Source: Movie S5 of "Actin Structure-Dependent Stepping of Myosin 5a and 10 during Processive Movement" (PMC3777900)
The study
The authors use single-molecule TIRF microscopy with purified proteins, not cells, to compare how two myosin motors, myosin 10 and myosin 5a, behave on single actin filaments and on flat, two-dimensional rafts of actin filaments cross-linked by fascin or α-actinin.

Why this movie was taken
It is the myosin 10 on α-actinin raft case; companion movies show myosin 5a and the fascin rafts. The motor is a bovine myosin 10 fragment (amino acids 1-940) forced to dimerize by a GCN4 leucine zipper, carrying Alexa Fluor 488-labelled calmodulin (green spots). The rafts, made from rabbit skeletal muscle actin, lie on the coverslip; in the study actin was labelled with rhodamine-phalloidin (red) or unlabelled phalloidin, and no red is evident in the two frames seen. Single small field, no printed labels. Captured at two frames per second, with playback 2.5 times real speed (stated for all movies); 111 frames. The ATP concentration of this movie and the scale are not given.

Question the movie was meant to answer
What do individual myosin 10 molecules do on actin rafts cross-linked by α-actinin?

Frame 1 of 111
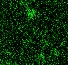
Each motor here is two myosin 10 heavy chains zipped together by GCN4, with a motor head and a calmodulin-binding neck on each chain. In other work, such dimers step toward the barbed ends of actin filaments: one head holds on while the other releases with ATP, swings forward and rebinds, so a molecule can take many steps before it falls off. The labelled calmodulin sits on the necks and therefore reports where the motor is. TIRF excites only a thin layer above the coverslip, so a motor held on actin gives a persistent spot while freely diffusing ones blur into background.

The track is a flat raft of filaments. α-Actinin is a long cross-linker that generally spaces filaments more widely than fascin and can join them in either polarity. The experiment asks whether a motor stays on one filament, crosses to a neighbour, turns back or stalls.

At the start, one strong calmodulin signal in the upper part of the field probably marks a bound motor or a few close together, and weaker patches below may be others, though they barely rise above the noise. Actin is not visible, so filament direction is unknown, and a single frame cannot show whether any motor is walking.

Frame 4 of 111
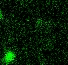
Myosin 10 is probably touching the raft only briefly here, with motors landing and leaving within a frame or so. The calmodulin signal that stood out at the start is gone from its place half a second later, when another appears about one and a half spot-widths to the side. Weaker, separate signals follow lower down, and at 1.5 s a much stronger one sits near the bottom edge, where no comparable signal was present 0.5 s earlier.

One molecule could link these positions, but it would have to move more than a spot-width per frame, turn sharply and brighten greatly. Separate binding events explain that more simply, so I would not call this walking. The initial signal therefore looks like a short encounter rather than a firmly held motor.

Each dimer can carry up to six calmodulins, three per neck, so labelling varies, but the newest signal may still be several motors or a small aggregate. Whether it stays or moves will show if it is truly engaged with actin.

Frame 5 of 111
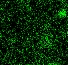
The strongly labelled myosin 10 signal near the bottom edge did not hold on to the raft: within half a second it falls to background, and the weaker one at the left edge is lost too. Several dyes bleaching together in one frame is unlikely for so strong a signal, so the whole motor, or small cluster, probably detached or drifted out of the thin TIRF layer. Its brief stay also fits an aggregate that passed near the surface without binding actin.

A new, weaker calmodulin signal appears near the upper right corner, six or more spot-widths away. Myosin 10 walks at a few hundred nanometres per second in other work, so no motor could have walked that distance in 0.5 s; this is probably a different molecule arriving. A dim, spread-out patch below the centre may be a motor moving during the exposure or lying just above the surface. No stepping along actin is visible yet.

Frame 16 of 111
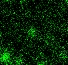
Myosin 10 is still binding mostly in short encounters: over these 5.5 s, strong calmodulin signals appear at scattered places, and most are lost within about a second. The strong one now at the lower left was absent half a second earlier, so it is probably a fresh arrival.

One site is different. Near the upper right corner, where a motor appeared at the end of the last interval, that signal is gone within 0.5 s, but another appears close by at about 3 s into the interval. It recurs there in four successive frames, 1.5 s in all, with its centre fixed to about a tenth of a spot-width, and it alternates between strong and weak before it is lost. Recovery rules out simple bleaching. This could be a motor held on actin while its necks move within the thin TIRF layer, or successive molecules landing at one spot. It makes no travel, so it is not a walking dimer.

The area right of centre also lights up twice, about 3.5 s apart, with little between. Repeated landings could mean accessible actin there, but with the raft unseen, chance or nonspecific sticking to the coverslip remains possible. No directed run is evident.

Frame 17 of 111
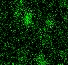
Myosin 10 keeps exchanging on and off the surface. The strongly labelled motor at the lower left is gone after 0.5 s, so its arrival was another short encounter, more likely ended by detachment than by all its dyes bleaching at once.

Over the same step, the weaker calmodulin signal near the centre disappears and a stronger, elongated one appears nearly two spot-widths above it. Its long axis points roughly back toward the lost signal, so a motor moving along actin during the exposure is possible. However, the jump is probably long for a walking myosin 10, although the scale is not given, and the signal brightened on the way. A fresh landing, or two motors side by side, fits at least as well. Its next positions should separate these.

The bottom-edge signal is the better candidate for a motor held on actin: it persists in both frames and now reaches further into the field, through slight movement or a neighbour landing beside it.

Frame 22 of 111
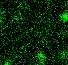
Myosin 10 now gives its best evidence of a lasting attachment. The calmodulin signal at the bottom edge recurs in every frame for 2.5 s, fading about 1 s in and then recovering. In the last second its centre shifts inward from the edge by roughly a spot-width. That gradual, one-way shift could be a dimer walking along actin, the first plausible run here. However, the fade and recovery also fit one motor leaving and another landing nearby, and two or three positions cannot establish a run.

A weaker signal near the lower right edge stays around one place from 0.5 s onward without consistent travel, as expected of a motor paused on actin or stuck to the glass.

Elsewhere, short encounters continue. The elongated signal above the centre vanishes in the next frame, so the possible run I raised gains no support. One motor appears at upper left for a single frame, and strong signals at the upper right edge and lower left corner are new arrivals, absent 0.5 s earlier.

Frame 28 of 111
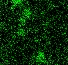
One myosin 10 signal, near the bottom edge, now looks held rather than walking. Its inward shift ends within the first 0.5 s, and it then recurs in every frame to the end of these 3 s, varying in strength, while its centre wanders by about half a spot-width and returns near where it began. If the earlier shift was a run, it was short and ended in a stall: it advanced at just under one spot-width per second, and a motor in the companion single-filament movie walks at about half a spot-width per second. A dimer stalled on actin would behave this way, perhaps with its heads caught on neighbouring filaments, but so would a motor stuck to glass or successive landings at one site.

The motor at the upper right edge lingers for about 1.5 s, dimming midway and shifting outward until it is cut off by the edge. It may have walked out of the field, though detachment is equally possible.

Elsewhere, exchange continues: a pair near the centre disappears within 0.5 s. Several motors now form a loose chain at upper left, some preceded by faint signals 0.5 s earlier. They may share a raft edge or filament, but without visible actin the alignment could be chance.

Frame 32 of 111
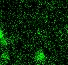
The myosin 10 near the bottom edge remains held: it is present in every frame for these 2 s, its centre staying within about a quarter of a spot-width. Signals have now recurred around this site for roughly 8 s, favouring a stalled or stuck motor over a walking one. Its calmodulin signal rises and stays stronger than at the start, whereas bleaching alone would only dim it. A second motor may have joined it, or its height in the TIRF layer may have changed.

A weak motor from the upper-left chain is a better candidate for a run. Its signal shifts left by nearly one spot-width over 1 s, a speed plausible for myosin 10, and then vanishes. Only three noisy positions support this, so separate landings remain possible.

The rest of the chain disperses within about 1 s, giving no support to a shared filament or raft edge. Single-frame encounters continue elsewhere, and strong signals at the left edge and lower left are newly arrived.

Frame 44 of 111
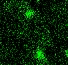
Myosin 10 now separates into two behaviours: a few motors that stay put and many that come and go. The one near the bottom edge is in every frame of these 6 s, within about a quarter of a spot-width, so its site has been occupied for roughly 14 s. Its calmodulin signal dims 1 s in and then recovers, which fits changing height in the TIRF layer or exchange of motors better than bleaching alone.

A second, weaker motor is probably held left of centre. Its signal recurs at one place for about 4 s, nearly fading midway, is strongest about a second before the end and is then almost lost. That late rise also argues against bleaching. Stalling on cross-linked filaments would explain both sites, but so would sticking to the glass.

Strong motors also touch down at the top, upper right and right edge for a single frame each. At the left edge, the paired signals vanish within 0.5 s, and a similar pair appears about 4.5 s later, slightly displaced, then leaves. That hints at favoured landing sites, perhaps accessible actin. The strong motor at upper left is a new arrival. No directed run is convincing.

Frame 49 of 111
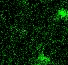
The myosin 10 near the bottom edge stays attached but wanders more than before. It is present in every frame for these 2.5 s, making roughly 16 s at this site. After 0.5 s its centre lies about two-thirds of a spot-width toward the edge; it returns in the next frame and drifts out again by the end. A dimer walking toward one filament end should not reverse like this, so sway of a loosely held filament or a second motor landing alongside is likelier. In the last two frames its calmodulin signal stretches to one side, which also suggests a second motor. One molecule crossing between filaments would probably not show as such a stretch, because α-actinin is only about 35 nm long [PMC8478941]. This mobility weakens the idea of a motor rigidly stuck to glass, but exchange of motors remains possible.

The strong upper-left motor is replaced after 0.5 s by a weaker signal close by and a stronger one nearly two spot-widths away. Both vanish by the next frame, so separate landings are likelier than a walk. A lower-left motor lasts one frame. The strong motor at upper right follows a faint signal there 0.5 s earlier, consistent with a fresh landing.

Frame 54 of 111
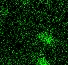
Myosin 10 near the bottom edge remains bound, now for about 18 s in all, but it has left the place where it was held. The side extension weakens within 0.5 s, as if the second motor beside it left. The centre then moves toward the edge, ending about half a spot-width from where this interval began and a full spot-width from the old site, and it stays there for the last 1.5 s instead of returning. This could be a few steps back along the way the signal first came, perhaps on a filament of opposite direction, or one motor leaving and another landing. Its calmodulin signal dims and then recovers.

The strong motor at upper right stays bound for at least 1 s, moving outward in both steps by just over two-fifths of a spot-width in all, and is then lost between two frames. So abrupt a loss from a strong signal points to detachment. The movement is larger than the frame-to-frame wander of the held motor and close to the speed of the walker in the companion single-filament movie, so a short run is plausible, although three positions cannot prove it.

Right of centre, a motor arrives, shifts sideways by under one spot-width in 0.5 s while weakening, and is nearly gone in the next frame. At the end an elongated signal spans both of those positions, probably fresh landings. Repeated use of this area supports a favoured binding site, perhaps exposed actin.

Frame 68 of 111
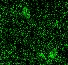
Myosin 10 now gives one of the better signs of a directed run. A signal leaves the long-held site near the bottom edge: it lies nearly one spot-width to the right after 2.5 s and over half a spot-width further 1 s later. It then stops, and over the next 3.5 s creeps inward by about three-quarters of a spot-width, ending in the lower right, under two spot-widths from where it started.

The fast part advances at about half a spot-width per second, as the walker does in the companion single-filament movie, and fits a dimer stepping along actin. The bend may mark a switch to a crossing filament or a curved track, though the raft is unseen. Identity is uncertain early on: the signal nearly disappears at 0.5 s, and at 1 s only weak ones remain near the old site, so a fresh motor may have begun the run. If it is the same motor, my earlier suspicion that it was stuck to glass was wrong.

At the top edge, toward the upper right, a motor lands at 2.5 s and at the same place 0.5 s later gives a signal several times stronger than the moving one, then is gone by the next frame. Its strength suggests more fully labelled motors or a small cluster joining it briefly. Elsewhere, short encounters continue. The elongated signal right of centre is lost within 0.5 s, and the ones at upper left and left of the moving motor are recent arrivals.

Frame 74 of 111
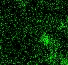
The myosin 10 that appeared to run into the lower right has stopped and is held there. Its calmodulin signal recurs in every frame for 3 s, with its centre staying within about a quarter of a spot-width. If this is one dimer, it probably stalled with its heads on neighbouring filaments, or reached a filament end or a place where a cross-linker blocks the way. The end of travel also leaves my run less secure, since a fresh motor landing at this site would look similar.

The signal varies only modestly and is as strong at the end as at the start, so there is no sign of bleaching or of a loosening hold. It broadens at 2–2.5 s, when a separate motor appears toward the lower right corner. That one is present while the held motor still is, so it is probably a new landing rather than the same molecule moving on.

Elsewhere, contacts remain short: upper-left and left-side motors last a single frame. The strong signal right of centre is a fresh arrival, in an area with weaker landings at 0.5 and 2 s.

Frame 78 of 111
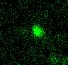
Myosin 10 keeps two lasting attachments in the lower right. The motor that stopped there shifts by nearly half a spot-width toward the corner in the first 0.5 s and then stays within about a tenth of a spot-width, so this area has been occupied for roughly 5 s since the motor stopped. The newer motor toward the corner also persists beside it, confirming two separate signals and suggesting that both are stalled on actin or stuck to the glass.

The strong motor right of centre is lost within 0.5 s. A faint, spread-out signal appears near the centre at 1.5 s, and by 2 s a far stronger calmodulin signal lies about three-quarters of a spot-width away. So sudden a rise suggests a cluster of motors, or a heavily labelled one, arriving from solution rather than one dimer walking in.

The background and held motors dim together as it appears, but the held ones stand as far above the noise as before. Each frame is therefore displayed on its own brightness scale, and changes in a motor's strength count only when the background does not change with it.

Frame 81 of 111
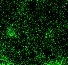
The strongly labelled myosin 10 near the centre now makes the clearest candidate run of the movie, then lets go. Over 1 s its calmodulin signal shifts by about half a spot-width in each of two successive frames, both diagonally toward the lower right. If the spot is diffraction-limited, that is roughly 200–300 nm/s, near the 300–400 nm/s reported for myosin 10 dimers on single filaments [PMC5025751, PMC5346999]. Its elongation along the path fits movement during exposure, though several motors travelling together would also look like this. I called it a cluster arriving from solution; that may explain its arrival, but it then seems to have engaged a filament. Three positions cannot exclude drift near the surface.

By 1.5 s the signal is gone, although it stood furthest above the background just before. Bleaching should have dimmed it first, so the motor probably detached. Background rises again at once, supporting display rescaling.

The two held motors in the lower right are now replaced by a broad signal nearer the bottom edge, so they moved or exchanged. The motor on the left is a new arrival.

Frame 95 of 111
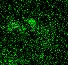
Myosin 10 is back to rapid exchange, and the long-held attachments in the lower right end. One second in, the broad calmodulin signal there gives way to one about a spot-width away, nearer the right edge. It recurs at nearly one place, weakens at 2.5 s, is strong again at 3 s and is then lost. A dimer could have walked to that place, but detachment and fresh landings fit as well. The loss of these motors argues against permanent sticking to the glass.

The left-side motor is gone by 1 s, when a strong one appears near the top for a single frame; another at the bottom-left edge follows 0.5 s later and is equally brief. At 2.5 s the surface is almost without strong signals. At 3 s a motor lands at upper left, close to where the top one had been, and stays for about 1 s, fading in place. A strong, broad signal to the right, perhaps several motors together, lasts one frame. These positions are too far apart for one walker.

The strong motor above and left of centre arrives at 5.5 s and is present in every frame to 7 s in nearly the same place, so it is probably held or paused. Weaker motors beside it are new arrivals. No directed run is convincing.

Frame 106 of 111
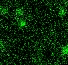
One myosin 10 stays attached for several seconds and possibly takes a short run before letting go. The strong motor above and left of centre shifts toward the top of the field by roughly half a spot-width in the first second and about a quarter more in the next. It then falls back slightly and hovers until 3.5 s. The early movement could be stepping along actin followed by a stall, perhaps with the heads caught on neighbouring filaments, but the reversal is almost as large as the second shift, so an anchored motor wandering in place fits too. By 4.5 s its calmodulin signal is gone without clear prior fading, which favours detachment over gradual bleaching.

Around it, exchange continues. A broad, strong signal right of centre, probably several motors or an aggregate, appears at 1 s and is absent at 2 s; a motor left of centre is similarly brief. The motor at the lower right edge persists over the last second and may be held, while those across the upper field and at upper left are probably fresh landings.

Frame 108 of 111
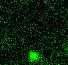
A strongly labelled myosin 10, probably several motors or an aggregate, lands near the bottom edge and stays for at least 0.5 s. Its calmodulin signal is absent at the start, far above every other at 0.5 s, and still there at 1 s with its centre moved by less than a tenth of a spot-width. That means no detectable walking yet. It could be stalled on actin, held by several heads at once, or stuck to the glass, and two frames cannot separate these.

Most other attachments end. The motors across the upper left are nearly all lost by 0.5 s. At upper right, a broader signal appears over one spot-width inward of a fading one, and both are gone at 1 s, so separate landings are likelier than a run. Display rescaling dims everything beside the newcomer at 0.5 s, including the motor at the lower right edge, which relative to the background is then as strong as before. By 1 s it has weakened and is partly cut off by the edge, so a motor held for about 2 s is now probably leaving the surface or the field.

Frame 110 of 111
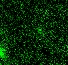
The strongly labelled myosin 10 near the bottom edge has let go, so its contact lasted only about a second. Within 0.5 s its strong calmodulin signal drops to a faint, spread-out patch. Display rescaling cannot explain this, because background rises at the same step. Many dyes bleaching together is also unlikely, so the motor or cluster probably detached as a unit, the patch perhaps being motors just above the surface. My suggestion of a stall or sticking now looks less likely than a brief contact.

A narrow signal appears at the left edge as that one is lost, and 0.5 s later it is much stronger and reaches about half a spot-width further inward. It may be a motor or cluster entering the field, or a fresh landing there. It lies over three spot-widths from the lost one, too far to walk in 0.5 s. A weak motor near the centre is new at the end. No directed run is evident.

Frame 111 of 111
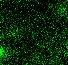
The strongly labelled myosin 10 at the left edge is still at the surface, now in its third consecutive frame, but it is not advancing. Its calmodulin signal has nearly the same strength, reach into the field and height along the edge as 0.5 s earlier, with any shift below about a tenth of a spot-width. My suggestion that it was entering the field therefore gains no support. A motor or cluster briefly held in place fits better, although the cut-off at the edge prevents a true position from being measured.

Elsewhere exchange continues. The weak motor near the centre is lost after one frame, while a broad, diffuse signal appears at upper right and a fainter one left of centre. Their spread suggests motors moving during the exposure or hovering just above the surface, rather than firmly bound dimers.

Over the whole movie, brief encounters predominate, with a few attachments lasting seconds and only tentative runs. With actin unseen, I cannot say whether α-actinin cross-linking causes the stalling or turning.

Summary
Each GCN4-zipped myosin 10 dimer binds actin with two heads. In other work, such dimers step toward barbed ends, and here the labelled calmodulin on their necks reports where they are. Over 55 s, about three-quarters of the separate signals lasted a single frame, as expected of motors landing briefly and detaching, though some may never have engaged actin.

A few attachments lasted. Between about 9.5 and 11 s a signal moved inward from the bottom edge by just over one spot-width, then stayed at one site until about 24.5 s, wandering by about half a spot-width without net travel. It shifted back toward the edge, and after nearly disappearing at about 27 s, it or a successor moved into the lower right by 30 s, then crept and stayed there until about 39 s. A strong signal near the centre shifted one way from 38.5 to 39.5 s and was gone by 40 s. Another, above and left of centre, stayed from 45.5 to 50.5 s with a small early movement. Later contacts lasted about 2 s or less.

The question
This movie answers the question only partly. On these α-actinin rafts, individual myosin 10 signals mostly make brief contacts, a few stay for seconds, and some may take short runs of about one spot-width. The long dwell shows in frames 22–50, and the candidate runs in frames 20–23, 49–51, 57–61, 78–80 and 95–97. Frames 4–5 and 107–109 show short encounters.

The companion movies set the scale. On single filaments, one myosin 10 walks about five spot-widths in 9.5 s, and on fascin rafts several signals make long one-way runs at similar speed. Here the candidate runs have comparable speed but are short, and the longest attachment has almost no net travel. With one movie of each kind, and ATP, labelling and raft coverage unmatched, that difference is suggestive only.

The runs are tentative, because noise, half-second sampling and possible replacement by fresh motors make identity uncertain. Without visible actin or a scale, I cannot tell walking along a filament from crossing or turning between filaments, nor stalling from sticking to glass. Nothing here isolates an effect of α-actinin.

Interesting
First, a site near the bottom edge held myosin 10 for about 14 s, with movement toward it beforehand and away from it afterwards. The heads may have been caught on neighbouring filaments and later freed, or motors may have exchanged there. Confidence in the dwell is high, and in one motor arriving, stalling and leaving low. Sparse two-colour motors, imaged faster on visible actin at several ATP concentrations, would separate these.

Second, landings return to the same places, such as right of centre (frames 14, 41, 50, 54, 74 and 97) and near the upper right corner (frames 5, 11 and 49). Pairs of separate landings within a spot-width of each other are about one and a half times as common as chance predicts. Accessible actin could make favoured binding sites, but sticky glass or uneven illumination could too. Confidence in the clustering is moderate, and in actin as its cause low. Landing maps compared with labelled rafts and with bare, blocked glass would test this.

Third, some signals two to four times stronger than the held motor appeared and vanished abruptly, as in frames 4, 60, 78–80 and 107–108. Small clusters may bind and detach as units, but one dimer can carry up to six labelled calmodulins, so unequal labelling could explain part of this, and some may only pass near the surface. Confidence in clusters is low to moderate. Photobleaching step counts and repeating the assay after centrifuging out aggregates would test it.

